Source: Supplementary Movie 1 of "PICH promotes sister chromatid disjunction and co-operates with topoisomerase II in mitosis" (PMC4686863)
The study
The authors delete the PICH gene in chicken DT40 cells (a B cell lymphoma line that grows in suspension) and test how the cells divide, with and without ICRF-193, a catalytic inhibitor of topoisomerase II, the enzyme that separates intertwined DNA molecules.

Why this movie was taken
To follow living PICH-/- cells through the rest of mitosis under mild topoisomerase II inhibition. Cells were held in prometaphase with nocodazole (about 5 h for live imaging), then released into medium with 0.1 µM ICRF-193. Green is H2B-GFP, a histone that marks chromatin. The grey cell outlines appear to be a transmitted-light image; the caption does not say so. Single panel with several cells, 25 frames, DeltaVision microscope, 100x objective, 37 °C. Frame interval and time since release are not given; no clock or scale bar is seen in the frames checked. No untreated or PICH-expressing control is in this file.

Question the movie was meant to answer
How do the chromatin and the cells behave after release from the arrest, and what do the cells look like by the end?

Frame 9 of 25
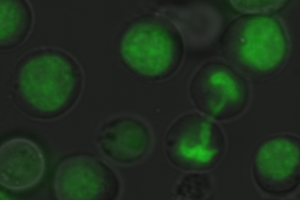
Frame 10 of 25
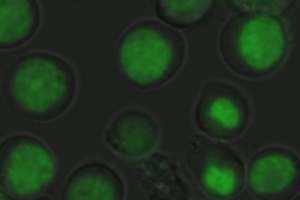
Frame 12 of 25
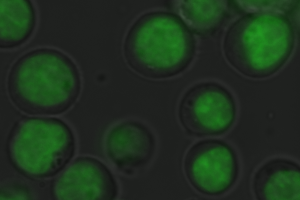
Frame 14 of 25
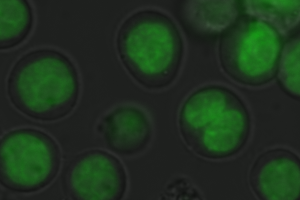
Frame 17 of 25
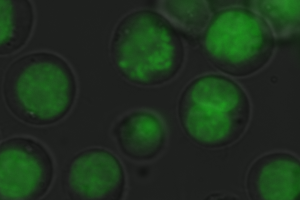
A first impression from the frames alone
Daughters rebuild nuclei and look separate, then coalesce within one frame interval, at a similar delay in both pairs. Seen: both pairs become two rounded cells with smooth interphase-like nuclei, then one outline encloses both nuclei 5 and 4 frames after cleavage. Neither pair shows a widening neck: central is two cells at 13 and one at 14, upper central two at 22 and one at 23. Known: before abscission, daughters share a narrow midbody channel. Inference: failure may be sudden release of a stable midbody or ring at a set time after mitotic exit, rather than gradual regression of a stalled furrow. A timed abscission attempt, or loss of midbody anchoring once nuclei reform, would fit. Only two pairs support this.

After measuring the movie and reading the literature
Divided-looking sister cells merge back into one
Two of two followed pairs of sister cells that looked fully divided, with re-formed nuclei, merged into one two-nucleus cell between consecutive frames; this is the failed cell division the paper already reports, and the movie is too coarse to show a sudden or timed release.

What could not be tested comes first. The movie has no membrane, cytoplasm or midbody signal and no control, so whether the sisters were still joined just before merging, and what let go, is unknown.

After chromosomes part, a furrow pinches the cell in two, but the sisters stay joined by a thin bridge until abscission. If DNA is trapped there, the bridge can fail and the sisters flow back together as one cell with two nuclei.

The first reader's observation holds in 2 of 2 pairs that can be followed. The cells cleave (frames 9 and 19), round up and rebuild smooth nuclei; one outline then encloses both nuclei at frames 14 and 23. Nuclear separation falls from 57 to 30 pixels and from 54 to 33 in one interval, and the line between sisters fades. The merged area is 5% and 14% above that of two fused spheres, roughly conserved. Drift-in or overlap does not fit.

The interpretation is not supported. Fig. 4b implies 5 min per frame (frames 8, 9, 13 are 45, 50, 70 min), but labels frame 14 as 95. I found no sign of a five-frame gap, though one or two lost frames cannot be excluded. At this sampling a neck opening over a few minutes looks instantaneous. In favour of speed, the central cell is already round at 14; the upper cell's slight elongation at 23 is weak evidence against it.

Movie 2, with an mCherry signal that fills the cytoplasm, offers one comparison. Its sisters rebuild nuclei and then merge through intermediate shapes over frames 9-12, about seven frames after cleavage. Thus the rapid merger and 4-5 frame delay are seen in 2 of 3 cells. The comparison is imperfect: this cell expresses ATPase-dead PICH, neck width depends on threshold and is not monotonic earlier, the halves separate at frame 5 under the stricter threshold, and its figure labels do not fit constant 5 min frames.

The source paper already reports the event: PICH-/- cells in ICRF-193 abort cytokinesis and become binucleated, attributed to furrow regression, and Fig. 4b shows this same central pair. A bridge is seen in only 1 of the 2 pairs here, so DNA as the cause is inferred for the other. Outside it, late regression with DNA bridges is known in mammary cells, 4.6-12 h after anaphase, and loss of membrane anchoring is already proposed.

What is left is an unmeasured delay and speed in two cells. Imaging faster than once a minute with membrane and midbody markers in many cells would decide it.

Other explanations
1. Sudden release of a midbody or ring at a set time. For: 2 of 2 pairs, 5 and 4 frames, no neck in a sampled frame, central cell round at once. Against: 5 min sampling cannot tell sudden from gradual; 1 of 1 cell in Movie 2 shows intermediate shapes over frames 9-12 and merges about 7 frames after cleavage. No midbody marker, so untested directly. About 5% for a timer; fast collapse without a timer remains possible.
2. True abscission, then fusion of separate cells. For: outlines look separate, contact flattens at 21-22, Movie 2 connection is not proven at frame 5. Against: touching non-sisters measured here did not merge (few pairs). Untested by any dye or membrane marker. About 5%.
3. Missing frames exaggerating the abruptness. For: the 95 min label on frame 14. Against: no sign of a five-frame gap; one or two lost frames not excluded for the central pair. It would not explain the upper pair. About 10-15% as a contributor; compatible with the best explanation.
4. A binucleate cell drifted in. Against: position, neighbours, size, loss of both daughters. <2%.
5. Stacked cells. Against: one closed outline for all later frames (3 for the upper pair, about 12 for the central). <1%.

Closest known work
Nearest: the source paper, PMC4686863 (opened): same cells, same outcome, this very pair in Fig. 4b. Left unreported: only the delay and abruptness of merger in two cells.
Nearest outside it: PMC3343085 (opened passages): human mammary cells with chromatin bridges complete furrowing normally, then become binucleate by furrow regression 4.6-12.0 h after anaphase. Same kind; different cells, much longer and scattered delay (3 binucleates).
PMC5192180 (opened passages): abscission failure and binucleation with Aurora B S227A, without changed time from telophase to midbody dissolution.
PMC8699595 (opened passages): review; furrow regression perhaps through loss of membrane anchoring, so that proposed mechanism is already in print.
PMC12217976 (opened passages): BLM-deficient cells abandon cytokinesis and become binucleate.
PMC4910772 (opened passages): fibres in the contractile ring cause binucleation.
PMC6702736 (not opened, abstract only): bridge septin suppresses furrow regression in detached cells.

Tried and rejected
A five-frame gap at 13-14 was tested by lag correlation, neighbour movement and background trend and not found; smaller gaps cannot be ruled out. A straight-line neck width in Movie 2 failed (zero widths). The replacement bottleneck width is threshold dependent: looser threshold 10, 19, 18, 27, 25, 28, 25, 31, 50, 54 px at frames 3-12; stricter 3, 7, 0, 22, 19, 16, 8, 18, 27, 52. Neither is monotonic throughout; both rise from 9 to 12, and the neck narrows before that. Other divisions in Movie 1 (lower right frames 3-6, left frames 22-25) could not add delays. Eight searches gave no fixed-delay midbody release in the titles and openings shown.

